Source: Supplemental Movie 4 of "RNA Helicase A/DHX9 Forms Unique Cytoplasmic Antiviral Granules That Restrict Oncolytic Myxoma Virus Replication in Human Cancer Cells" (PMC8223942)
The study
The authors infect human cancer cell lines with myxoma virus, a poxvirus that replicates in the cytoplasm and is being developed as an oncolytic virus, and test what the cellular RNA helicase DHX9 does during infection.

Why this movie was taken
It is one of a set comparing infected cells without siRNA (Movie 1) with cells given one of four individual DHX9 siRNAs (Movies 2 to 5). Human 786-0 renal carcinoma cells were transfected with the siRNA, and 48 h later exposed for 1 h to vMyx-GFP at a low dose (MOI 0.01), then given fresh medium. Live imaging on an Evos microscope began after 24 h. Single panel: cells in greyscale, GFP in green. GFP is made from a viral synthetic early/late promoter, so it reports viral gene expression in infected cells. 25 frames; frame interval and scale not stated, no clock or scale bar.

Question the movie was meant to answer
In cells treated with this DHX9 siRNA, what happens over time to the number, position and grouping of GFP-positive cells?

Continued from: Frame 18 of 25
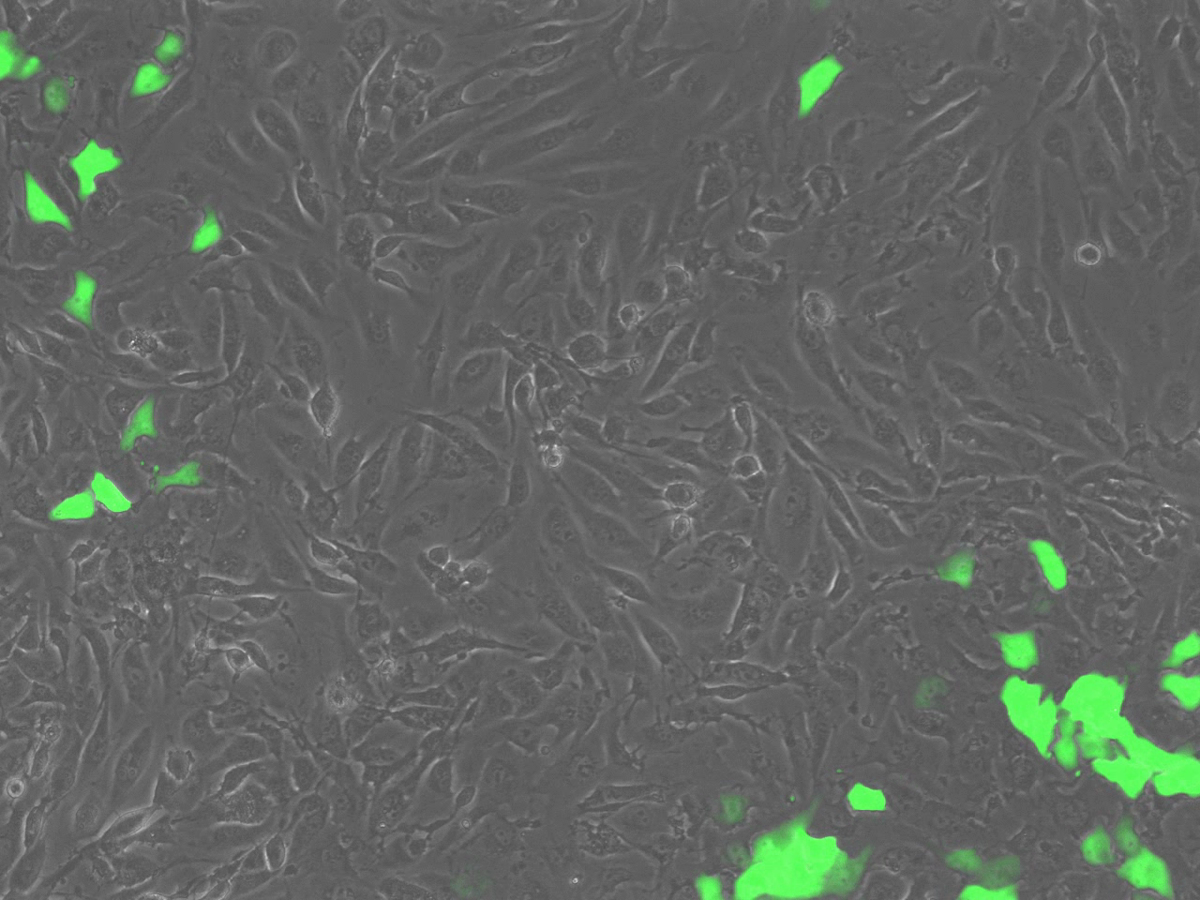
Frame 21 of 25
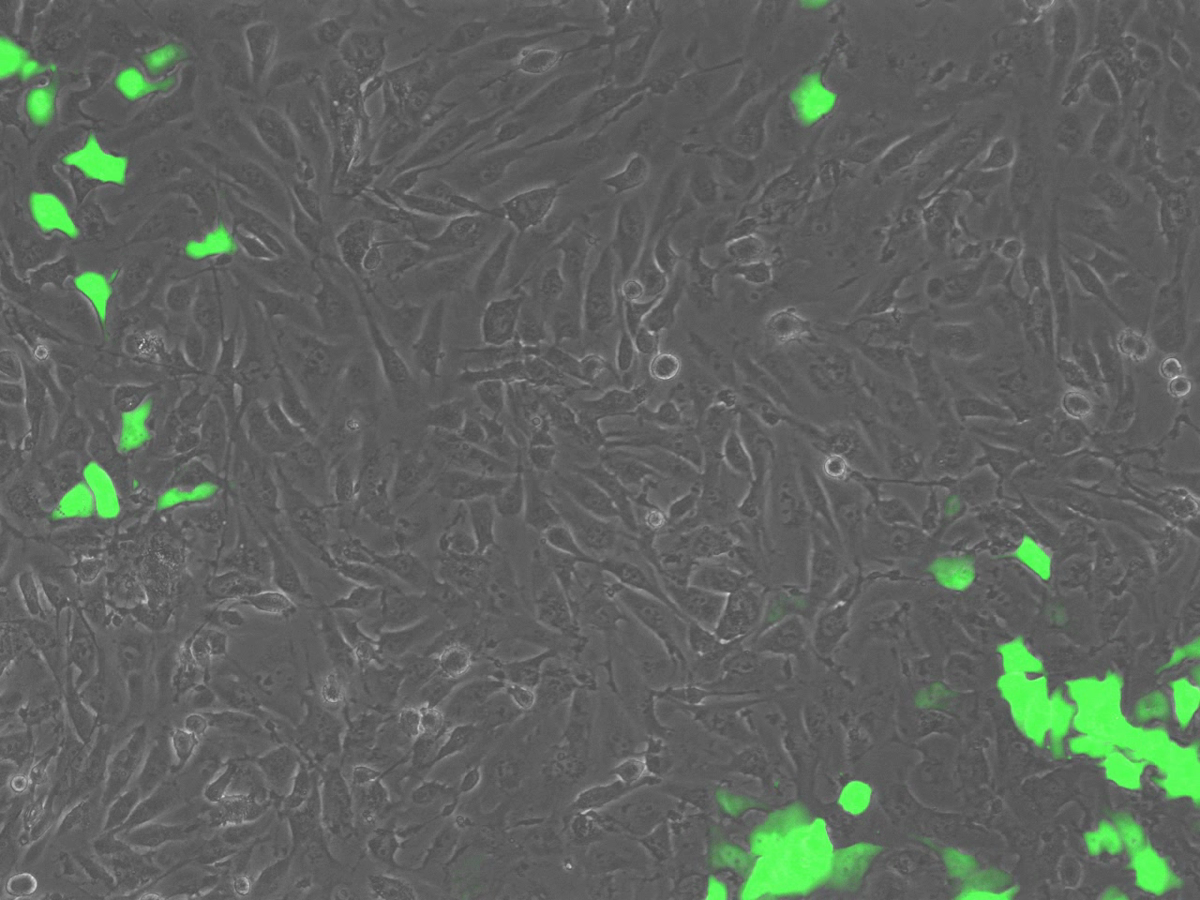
Viral gene expression is now starting beyond the earlier fringe of the largest focus while its gaps keep filling. On its right flank, a cell with no detectable GFP becomes clearly positive, and above and to the left two fainter signals emerge among negative cells. The more distant of these has no positive neighbour, so released virions or migrating infected cells probably contribute alongside local transfer. The lower focus also gains GFP on its left side.

The top-edge signal becomes bright, confirming a second infected cell near the upper cell, although a source outside the field is equally possible. On the left, maturing cells brighten more than new ones appear.

The isolated dim cell left of the main focus barely changes, so restricted infection remains plausible there. The split upper arm regains contact and the upper cell compacts again; none visibly lyses. Several GFP-negative cells round up, including a doublet near the right edge that is probably dividing.

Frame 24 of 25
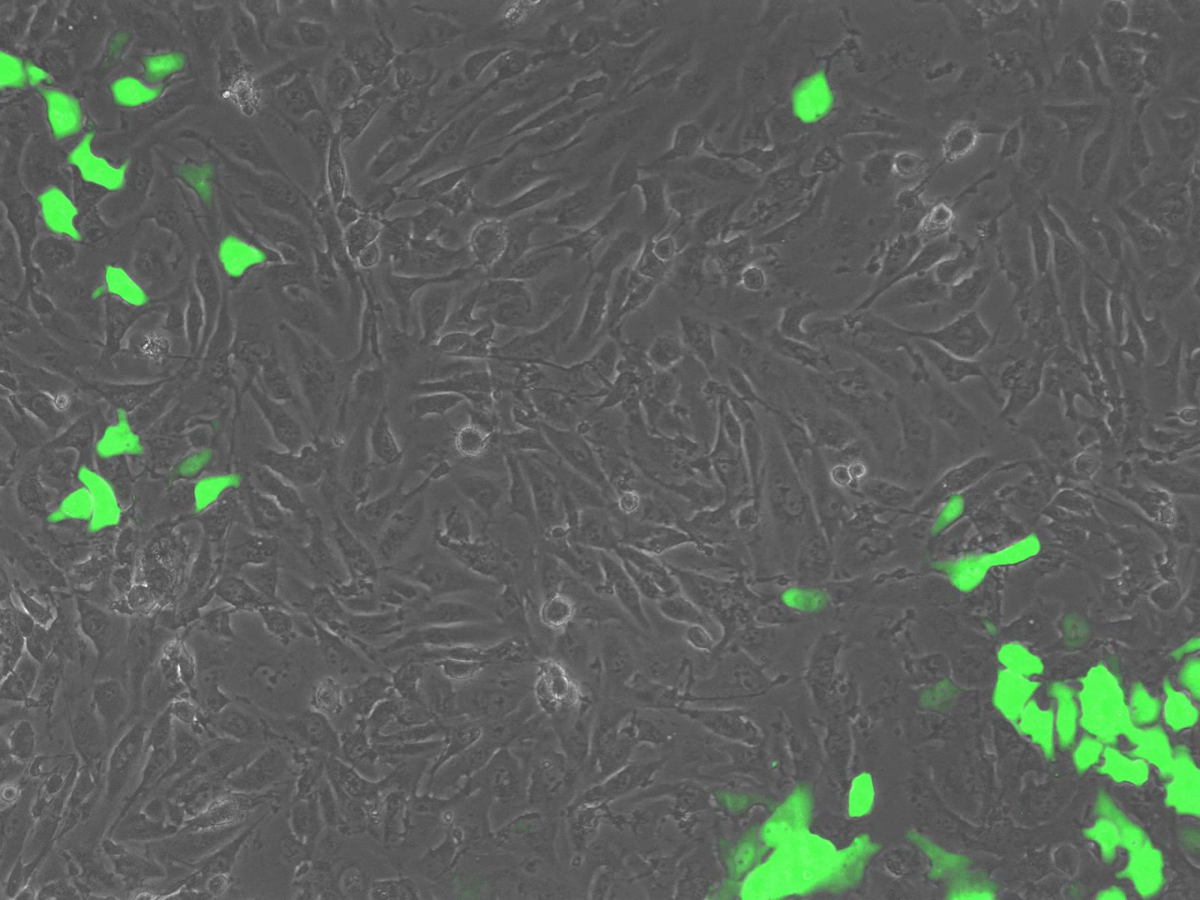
Progeny virus is probably starting another round of infection on the left side, where three faint cells switch on viral GFP among the mature expressers: one beside the upper-left cluster, one between that cluster and the former crescent cell, and one among the left-hand pair's neighbours. Near the main focus, the two faint outlying cells brighten steadily to clear expression. The farther one still lacks an immediately adjacent positive cell, so short-range spread without lasting contact remains plausible. The dim cell left of the focus barely changes, still suggesting restricted infection.

Above the main focus, the elongated positive cell extends a process to its once-faint neighbour and stays joined to it as one continuous bright shape. Saturation hides any border, so this may be contact or fusion. It shows infected cells actively reaching each other.

Within the main focus, dark clefts open instead, as infected cells narrow and pull apart. Much of the apparently continuous mass was therefore separate cells, not a syncytium, and this fits cytopathic retraction without visible lysis. The top-edge cell disappears from view, most likely by moving out of the field, leaving the upper cell without a visible positive neighbour. The GFP-negative right-edge doublet is gone, probably flattened, while a small rounded cell above the main focus becomes a doublet, probably another division.

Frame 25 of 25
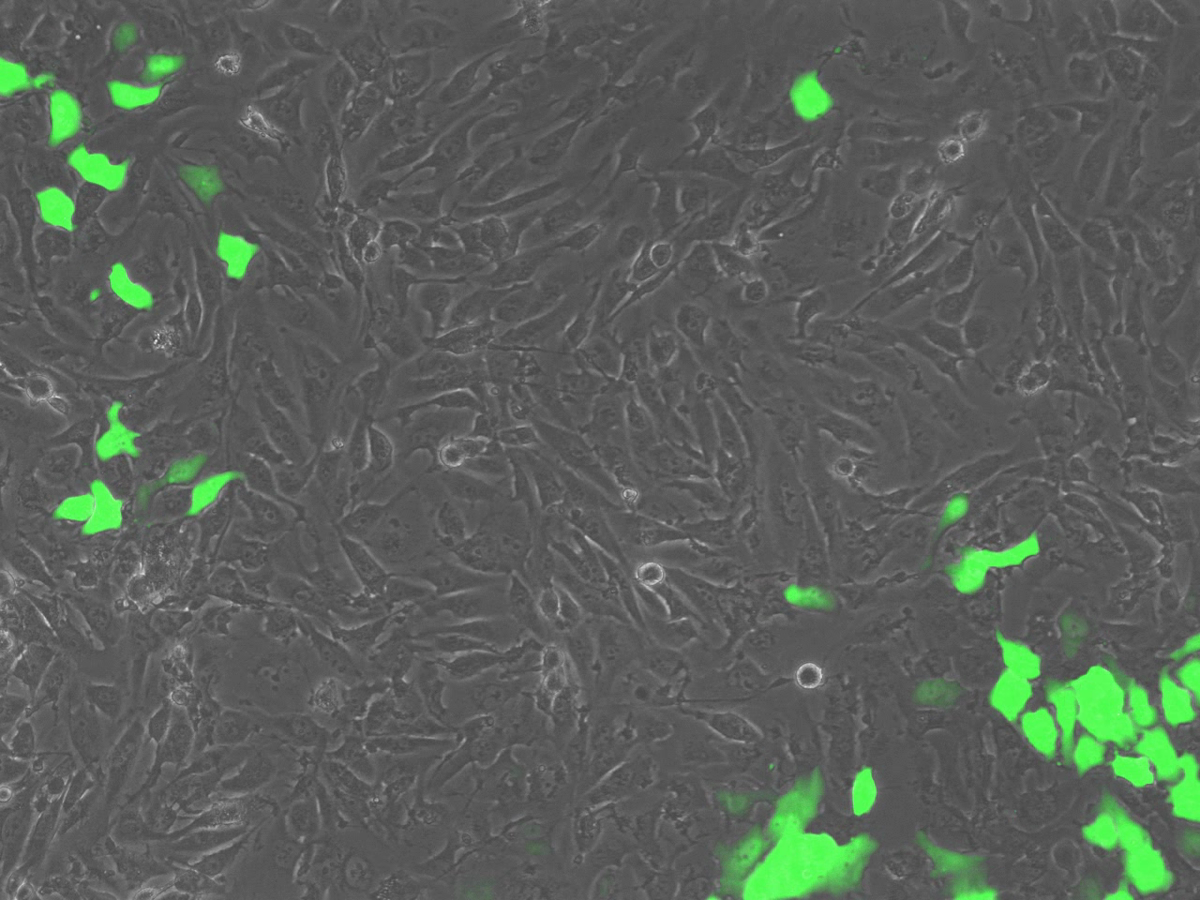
The movie ends with infection still advancing locally. On the left side, the recently infected cells beside the upper-left cluster and between that cluster and the former crescent cell gain viral GFP, while a new weak signal appears among the left-hand pair's neighbours, consistent with continued seeding by progeny virus. Near the main focus, the two outlying cells remain positive, the two joined cells stay in contact, and the long-dim cell to the left stays weak, so restricted infection there is still plausible. Well left of the lower focus, very faint signal near the cell that had lost its GFP may mark new infections at an early stage.

In the main focus, a cell pulls free of the upper arm and clefts widen, strengthening the case for separate, contracting cells rather than a syncytium, still without visible lysis. A tiny signal above the upper cell could be a returning process or debris and does not establish a new infection.

A GFP-negative cell newly rounds between the foci, probably for mitosis. Overall, positive cells have multiplied mostly around a few foci while most of the sheet remains GFP-negative; whether DHX9 depletion altered this cannot be read from this field alone.

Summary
Myxoma virus replicates in the cytoplasm of these 786-0 cells, and GFP from its early/late promoter reports viral gene expression. At MOI 0.01 few cells receive input virus, so later infections probably come largely from progeny. At frame 1, at least 24 h after infection, viral expression is limited to a few separated sites. Through frames 5–8, dim cells around the two lower-right foci become strongly positive. By frame 14 the largest focus is filling in and extending, and a second wave begins on the left side, maturing by frame 18. From frame 21 to 25, further cells switch on beyond the fringes. Infected cells crawl, contract, reach one another and pull apart; clefts in the main focus by frames 24–25 show that much of it consists of separate cells. None visibly lyses, but one outlying cell loses most of its GFP. GFP-negative cells keep rounding and probably dividing, and most of the sheet remains negative. Because the frame interval is unknown, these events cannot be converted to hours or rates.

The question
GFP-positive cells increase from roughly 20, including dim ones, to about 40 or more; saturation and touching cells prevent exact counts. The GFP-positive area rises about fourfold, from 1.6% of the field at frame 3 to 6% at frame 25; it grows proportionally more on the left side, which started with less, than around the lower-right foci. New positives appear mainly around the two lower-right foci throughout and in a loose left-side cluster (frames 12–25). Some lie a cell or more from the nearest positive cell. The centre stays almost entirely negative, and the upper cell gains no lasting positive neighbour.

The movie answers how number, position and grouping change in this field, but not whether DHX9 depletion caused it. The no-siRNA movie starts with a single positive site and ends with one small focus covering about 0.8% of its field, well below this one; yet its positive area also grows about sixfold over its 24 distinct images. The visible gap is therefore largely present at the start, and one field each cannot separate more initial infections from faster spread. The fields for the other siRNAs also differ widely at the end, from about 1.7% to 11%. Earlier work did find larger myxoma foci in 786-0 cells after DHX9 knockdown, scored 3 days after infection (PMC5691082). Replicate fields matched for starting infections and confirmed knockdown are still needed here.

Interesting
1. The upper infected cell expresses GFP strongly from frame 1 to 25 yet establishes no lasting positive cluster, although a second positive cell appears near it at the top edge around frames 18–21 and then leaves view. It may release little infectious virus. Moderate confidence in the observation, low in the cause. Test: isolate single GFP-positive cells, titrate their progeny and stain late viral proteins.

2. Some infections do not progress. A cell left of the main focus stays dim through frame 25 while others become strong, and an outlying cell left of the lower focus brightens to frames 6–9, fades from about frame 12, nearly vanishes by frame 15 and does not recover. Infection may be restricted or aborted there, for example by residual DHX9 or another antiviral response; a brightness change shared by all dim cells at frame 15 explains only part of the fade. Fairly confident in both observations, low in the cause. Test: follow dim cells longer, then fix and stain for DHX9, viral DNA factories and late proteins.

3. Infected cells in the main focus separate while staying attached (frames 24–25), whereas two infected cells above it reach each other and stay joined (frames 22–25). The first suggests cytopathic retraction; the second may be contact or fusion, and moving cells might carry virus across gaps. Moderate confidence in retraction, low in fusion or carriage. Test: label membranes and virions, and compare spread with motility inhibitors, checking virus replication, or with neutralising antibody against released virus.

